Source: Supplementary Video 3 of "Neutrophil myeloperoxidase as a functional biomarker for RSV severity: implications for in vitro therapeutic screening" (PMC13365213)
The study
The authors grow human airway epithelial cells at an air–liquid interface (ALI), with or without endothelial cells, infect them with RSV, add neutrophils, and test two antiviral drugs, remdesivir and RSV604.

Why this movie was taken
It is a check of the epithelial cultures used in the antiviral part of the study. Primary human airway epithelial cells were kept at ALI for 28 days so that they would differentiate into an epithelium that includes ciliated cells. The antiviral experiments used bronchial cells, bought from a supplier, from a 2-year-old donor; that this film shows those cells is likely but not stated. It is a single-panel, greyscale, transmitted-light, high-speed video with no fluorescent marker, about 255 frames. The frame rate, scale, viewing direction, and whether this culture was infected or treated are not given, and no clock or scale bar is seen in the first and last frames.

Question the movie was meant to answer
Is there movement in the culture, and if so where in the field and of what kind?

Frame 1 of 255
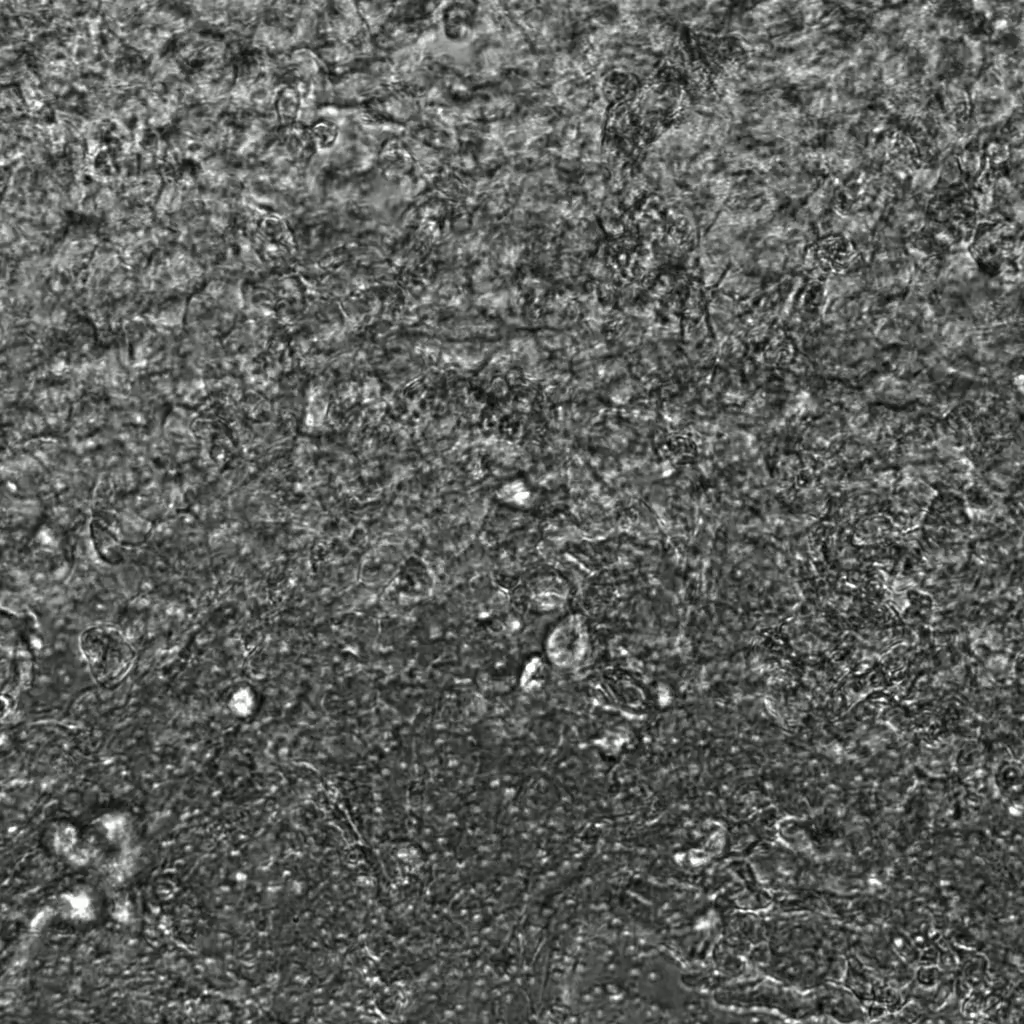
The system is a human airway epithelium rebuilt from primary cells. In such cultures, basal cells sit on a porous support and give rise to secretory cells, which release mucins and fluid, and to ciliated cells, whose apical surface carries a couple of hundred motile cilia. Dynein motors burn ATP to slide the microtubule doublets of each cilium, bending it typically around ten times a second near body temperature; coordinated strokes push mucus and trapped particles along. RSV infects mainly ciliated cells, so an antiviral test needs a culture in which these cells have matured. The film asks whether anything moves, and where.

At this moment the culture looks like a crowded, continuous layer with no obvious large gap, though cell borders are mostly unresolved and contrast comes only from refraction. The coarser texture in one half and the smoother, dotted texture in the other may reflect different apical surfaces, or simply different focal depths; the dots could be granules, surface projections or support pores. Bright, rounded bodies, single and clustered, are probably loosened or shed cells, or mucus. One still cannot show beating, identify ciliated cells or reveal infection; motion in later frames must provide that evidence.

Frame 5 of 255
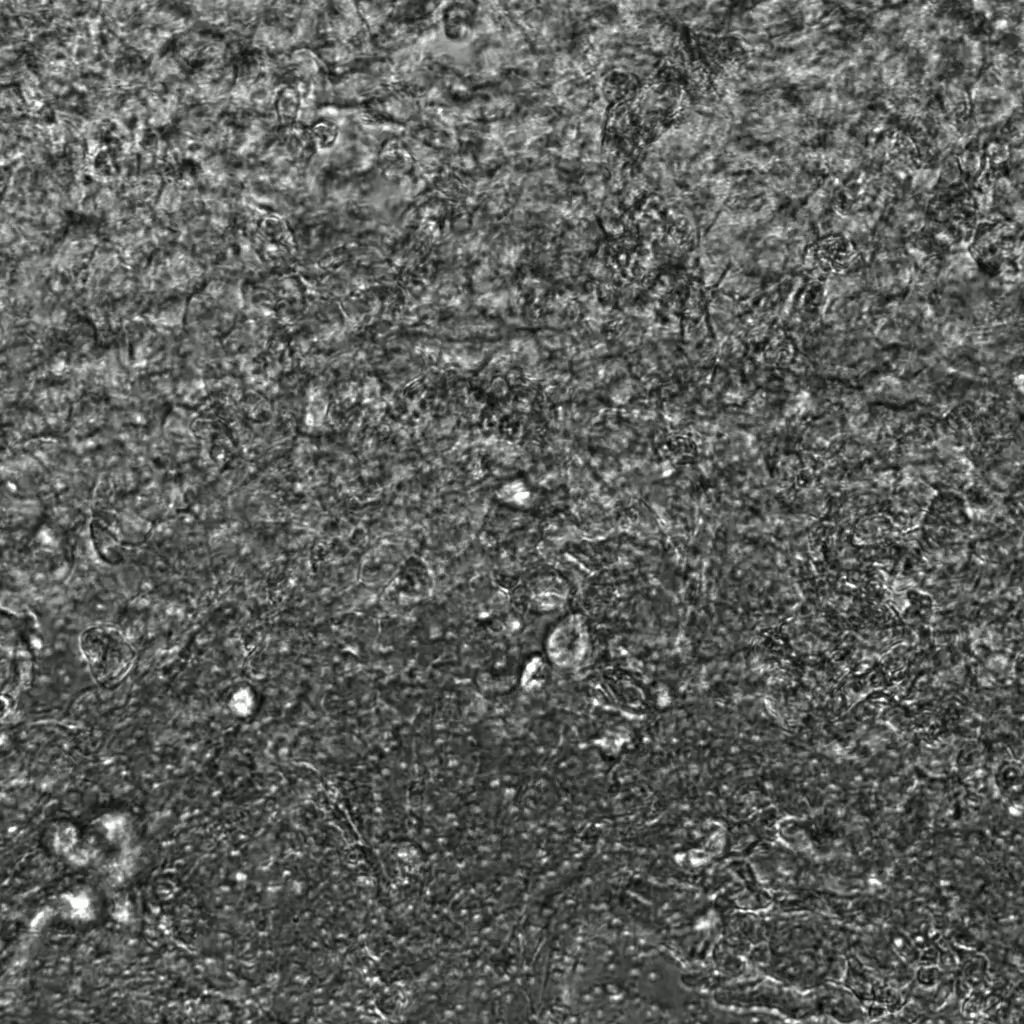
Parts of the epithelium are already active. Over these four intervals the fine texture changes strongly inside scattered patches in both the rough and the dotted region, while the layer between them barely alters. Motile cilia on separate ciliated cells would give this pattern. Stage vibration, focus drift or lamp flicker would affect the whole field together, and cell borders and folded outlines hold their places.

The small bright body beside the folded outlines also shifts slightly and grows fainter and more compact, so something is probably pushing it or tilting it. The teardrop-shaped cell next to the cluster stays put, and no mucus travels across the surface.

No patch has yet gone out and back, so this is movement but not yet rhythm. The frame rate is unknown: at about 100 frames per second, four intervals would cover only 40 milliseconds, less than half a beat at ten per second. A return of the same texture later would point to beating.

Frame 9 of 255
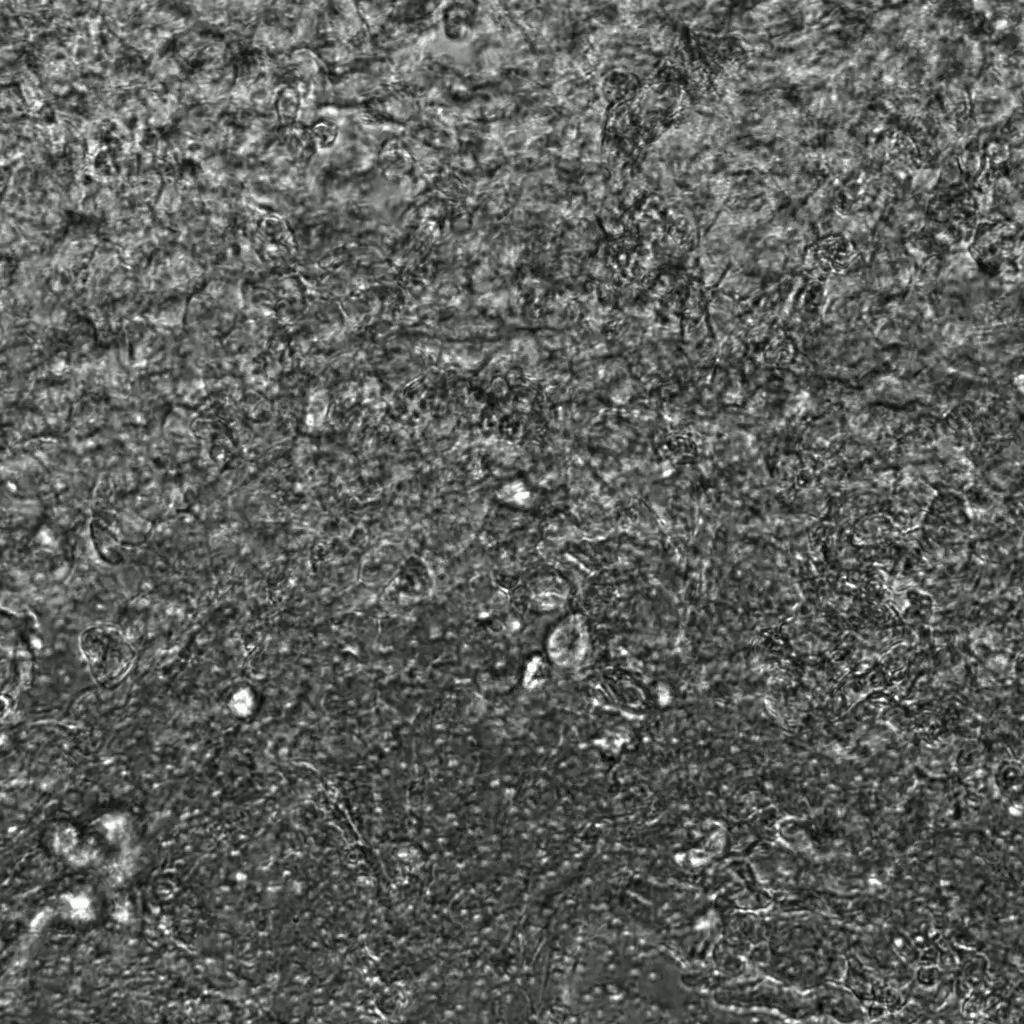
The same patches of epithelium keep changing, and by now their texture is about as unlike the first frame as it becomes in this opening stretch. That is what half a ciliary stroke cycle would look like: the cilia have been carried away from their starting posture, while the cell bodies beneath stay anchored by their junctions. The areas between patches are almost unchanged, so the activity belongs to particular groups of cells.

The small bright body by the folded outlines, compact and faint around frame 5, is full and bright again and has begun to swing the other way. The narrow body beside the teardrop-shaped cell shifts by a small fraction of its length. Both probably rest on, or are tethered by mucus to, a surface stirred by cilia.

Eight intervals have passed. If this is half a beat, a whole one would take about sixteen to eighteen frames. Nothing has been carried along, and nothing here bears on infection or drug effect.

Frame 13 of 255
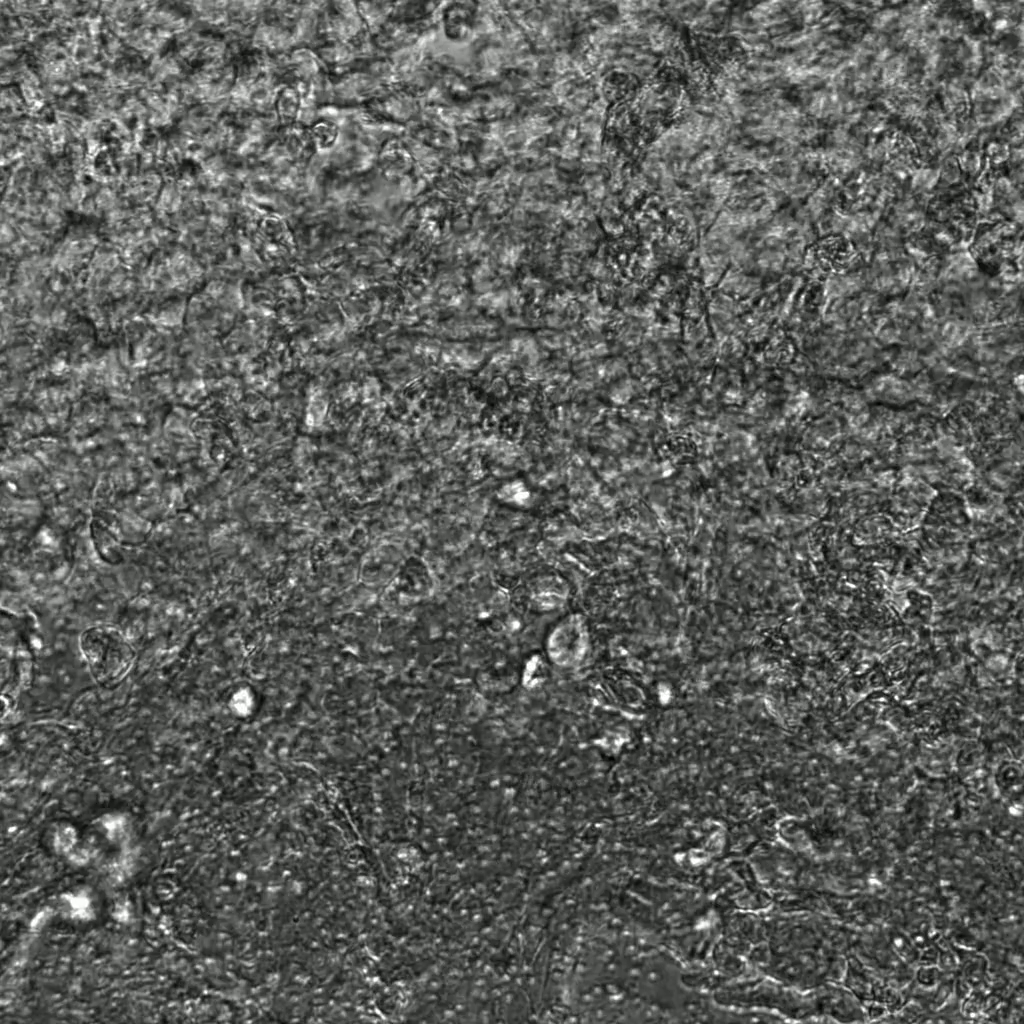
The active patches appear to be at the turning point of a cycle. From frame 9 to frame 13 their texture keeps changing from frame to frame but grows no more different from the opening one, as expected when cilia finish one stroke and start the opposite one. The quiet epithelium around them remains steady.

The small bright body by the folded outlines has reached the far end of its swing, displaced from its frame-3 position by roughly a sixth of its own length. Its neighbours, the teardrop-shaped cell and the folds, hold still, so this is local pushing and not a shift of the culture. Ciliary stirring beneath a tethered body is the simplest cause, though the cilia themselves are too fine to see one by one.

Twelve intervals would be about 120 milliseconds at an assumed 100 frames per second. The beat would then be slower than ten per second; a faster camera would bring it back to that range. If this is beating, the patches and the body should now return.

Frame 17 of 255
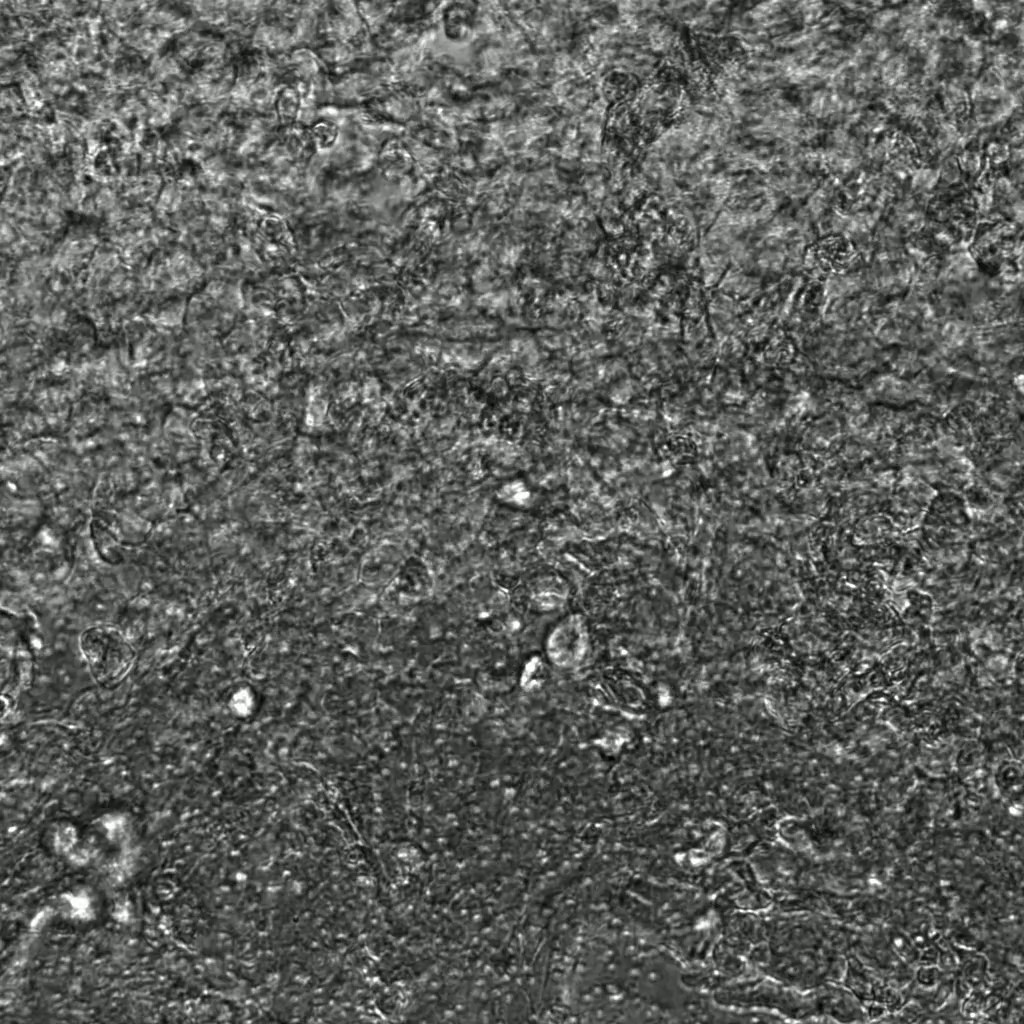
The active patches now return toward their opening appearance, completing a first cycle in about seventeen frames. Repetition of the same texture in the same places is what beating cilia produce, because each cilium ends its recovery stroke where it began. The intervening epithelium has stayed steady, which argues against flicker of the whole image.

Loose bodies move with them. The small bright body by the folded outlines swings back most of the way to where it started, and the narrow body beside the teardrop-shaped cell rocks slightly and changes slant. The teardrop cell and the folds hold still. These bodies are probably shed fragments or mucus, held by a tether and pushed to and fro by the cilia around them; bulk flow would have carried them on in one direction.

One cycle is not yet a rhythm. If ciliary dynein drives it, further cycles should follow at a steady rate.

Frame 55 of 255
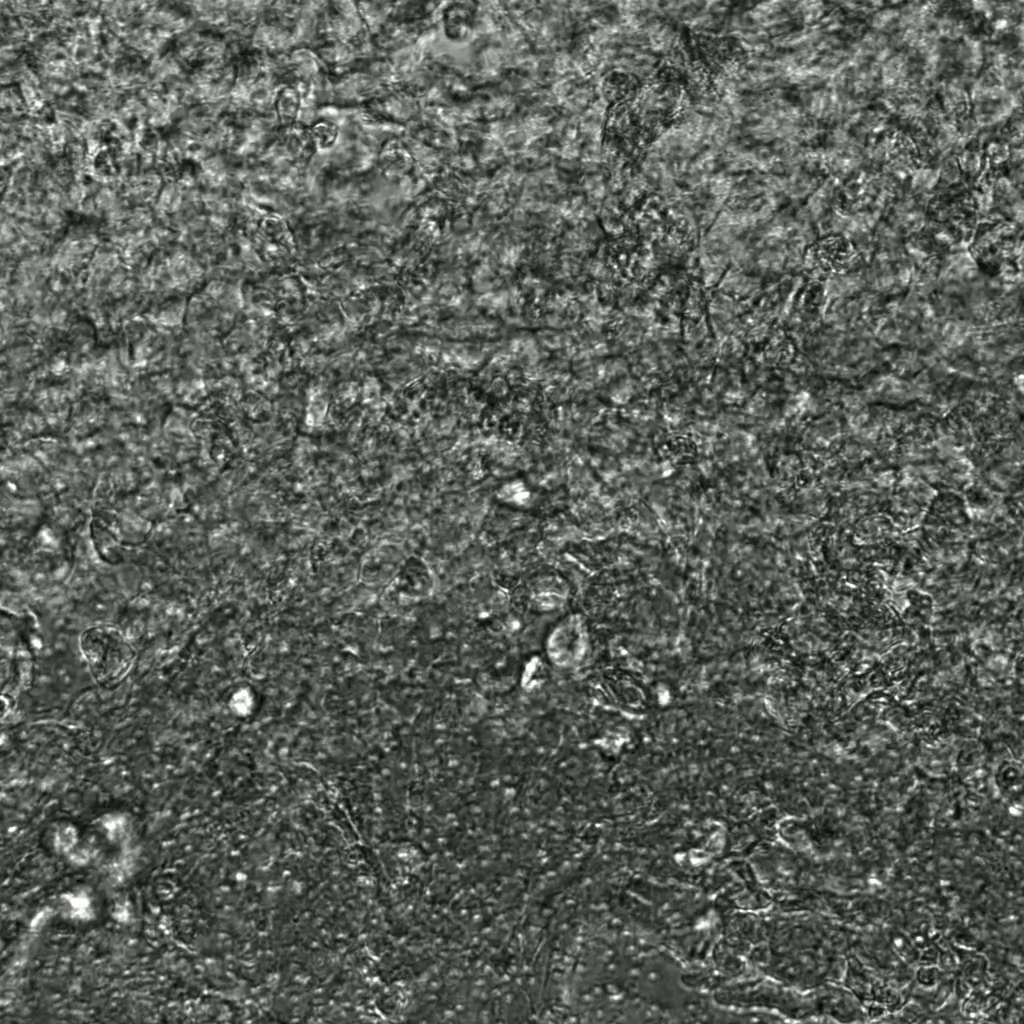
The patches of epithelium go on beating through about two more cycles, in step with the seventeen-frame period seen at the start, so the rhythm is sustained. Cells stay anchored and there is no net transport around the teardrop-shaped cell, which is compatible with cilia returning to their start after every stroke.

The tethered bodies do not all follow in the same way. The narrow body beside the teardrop cell keeps rocking about a fixed point. The small body by the folded outlines makes one more large swing, then from about frame 30 moves much less, although patches nearby stay active. It may have settled into a position less exposed to the strokes, or its mucus tether may have changed; the film does not report which. A general loss of ciliary drive is unlikely, since the surrounding patches did not weaken.

This layer therefore contains active cells. How many, and whether their strokes are coordinated enough to clear mucus, remains open.

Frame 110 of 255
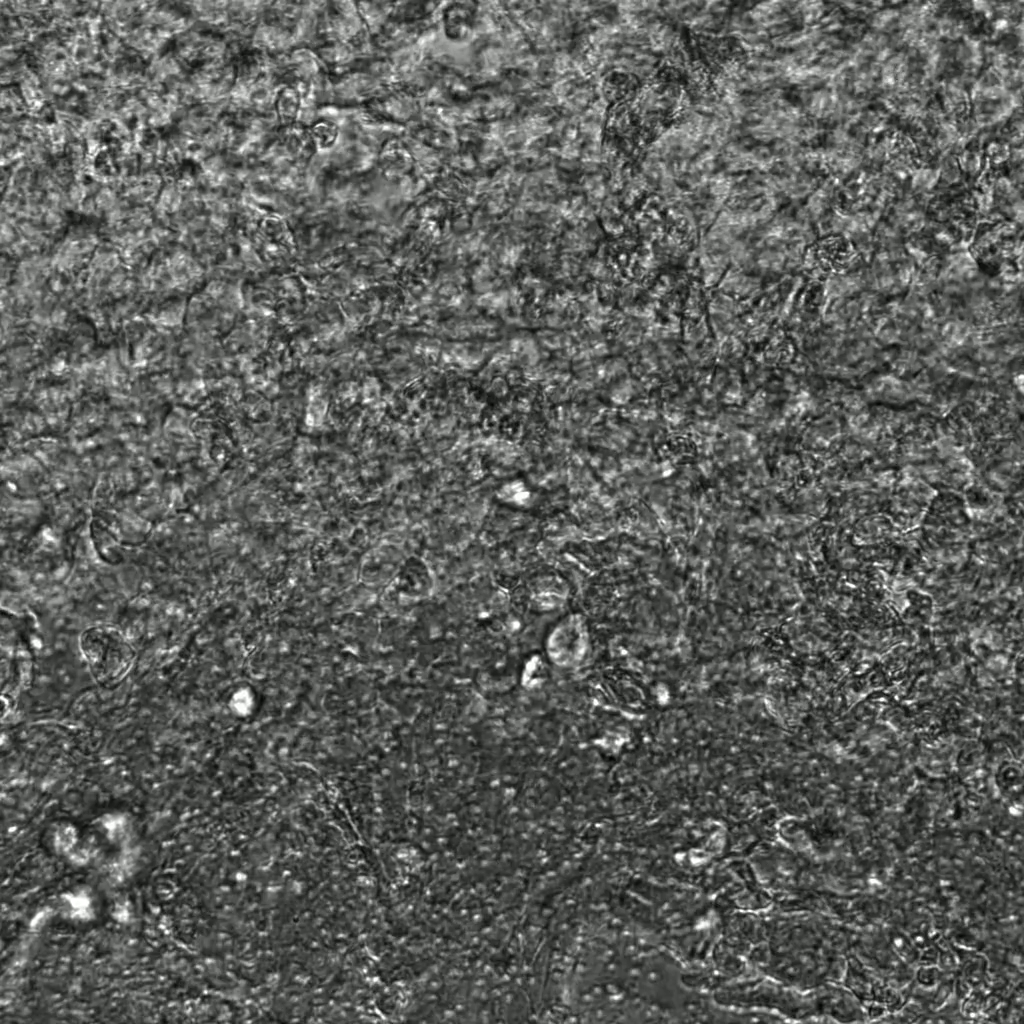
The ciliated patches beat through about three more cycles without slowing. Most take sixteen to twenty frames per cycle, and each returns to a similar texture while the epithelium beside it stays quiet. Image flicker would give one rhythm over the whole field; here neighbouring areas keep similar rates and distant ones often differ, as expected of separate ciliated cells each running its own dynein-driven beat. Single cilia are not resolved, so the shape of the stroke cannot be judged.

The frame rate is not given. A related RSV study recorded at 198 frames per second (PMC7406857), at which this would be about eleven beats per second; another ALI study used 100 (PMC13224156), which would make it nearly six.

Beating produces no general transport: the teardrop-shaped cell, the folds and the dots of the smoother region keep their places. Small bodies rock, and one near the edge of the field, beside a cell with a curved dark border, has crept slightly to one side. Mucus may be stuck, or the patches too scattered to push together.

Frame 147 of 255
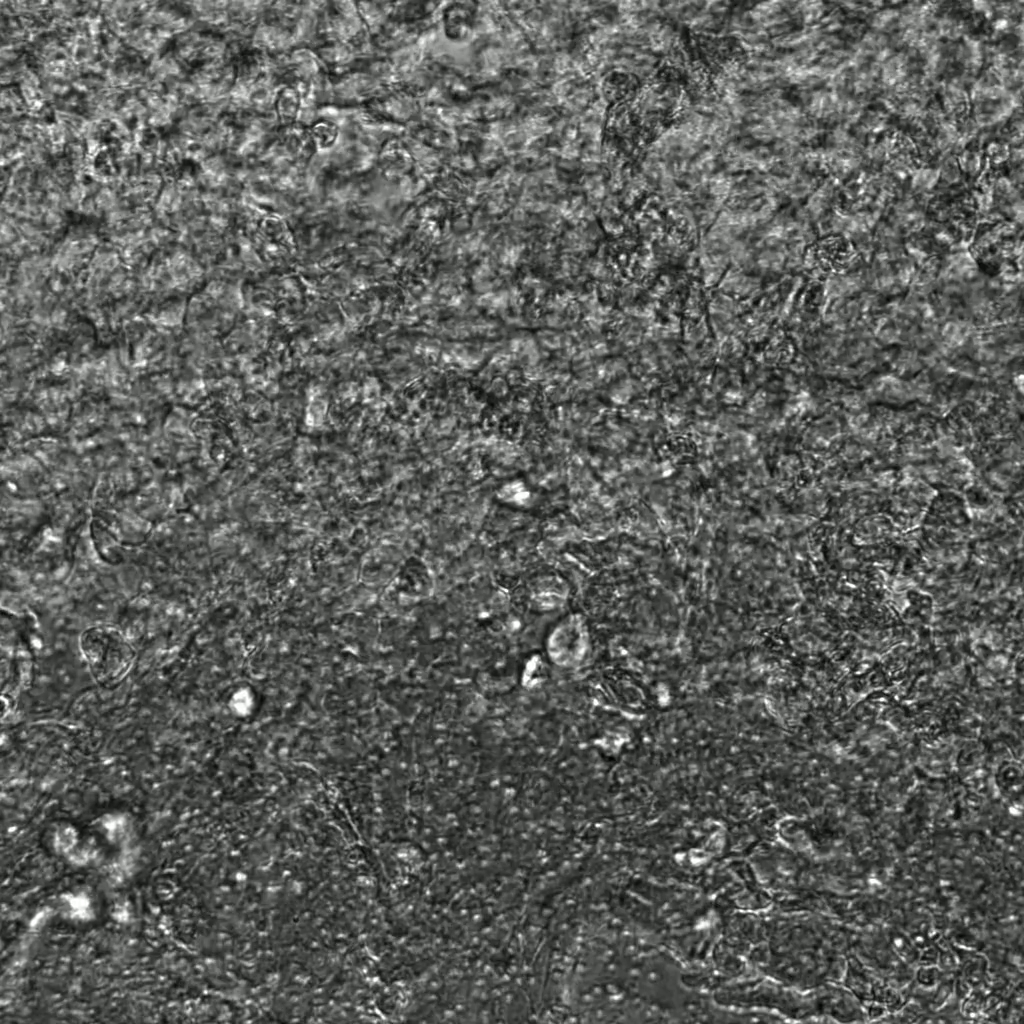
The ciliated patches continue to beat, through about two more cycles. Their texture becomes unlike that at frame 110 after some eight frames and like it again after about sixteen or seventeen, so the match is a true recurrence and not a slowly varying background.

The small body by the folded outlines starts to swing strongly again. From about frame 115 it rocks every fifteen frames or so, over about a quarter of its own length, between a full, bright outline and a compact one. The nearby patch beats at a similar rate, so its cilia are probably driving the body. The teardrop-shaped cell and folds do not travel.

The body near the edge of the field behaves differently. It has continued to creep to one side, changing shape most abruptly near frame 131, and is now about a fifth of its own width from where it began, while neighbouring cell outlines stay fixed. It also wobbles slightly as it goes. A slipping mucus tether over beating cilia would fit, but a slow change in the body itself is possible.

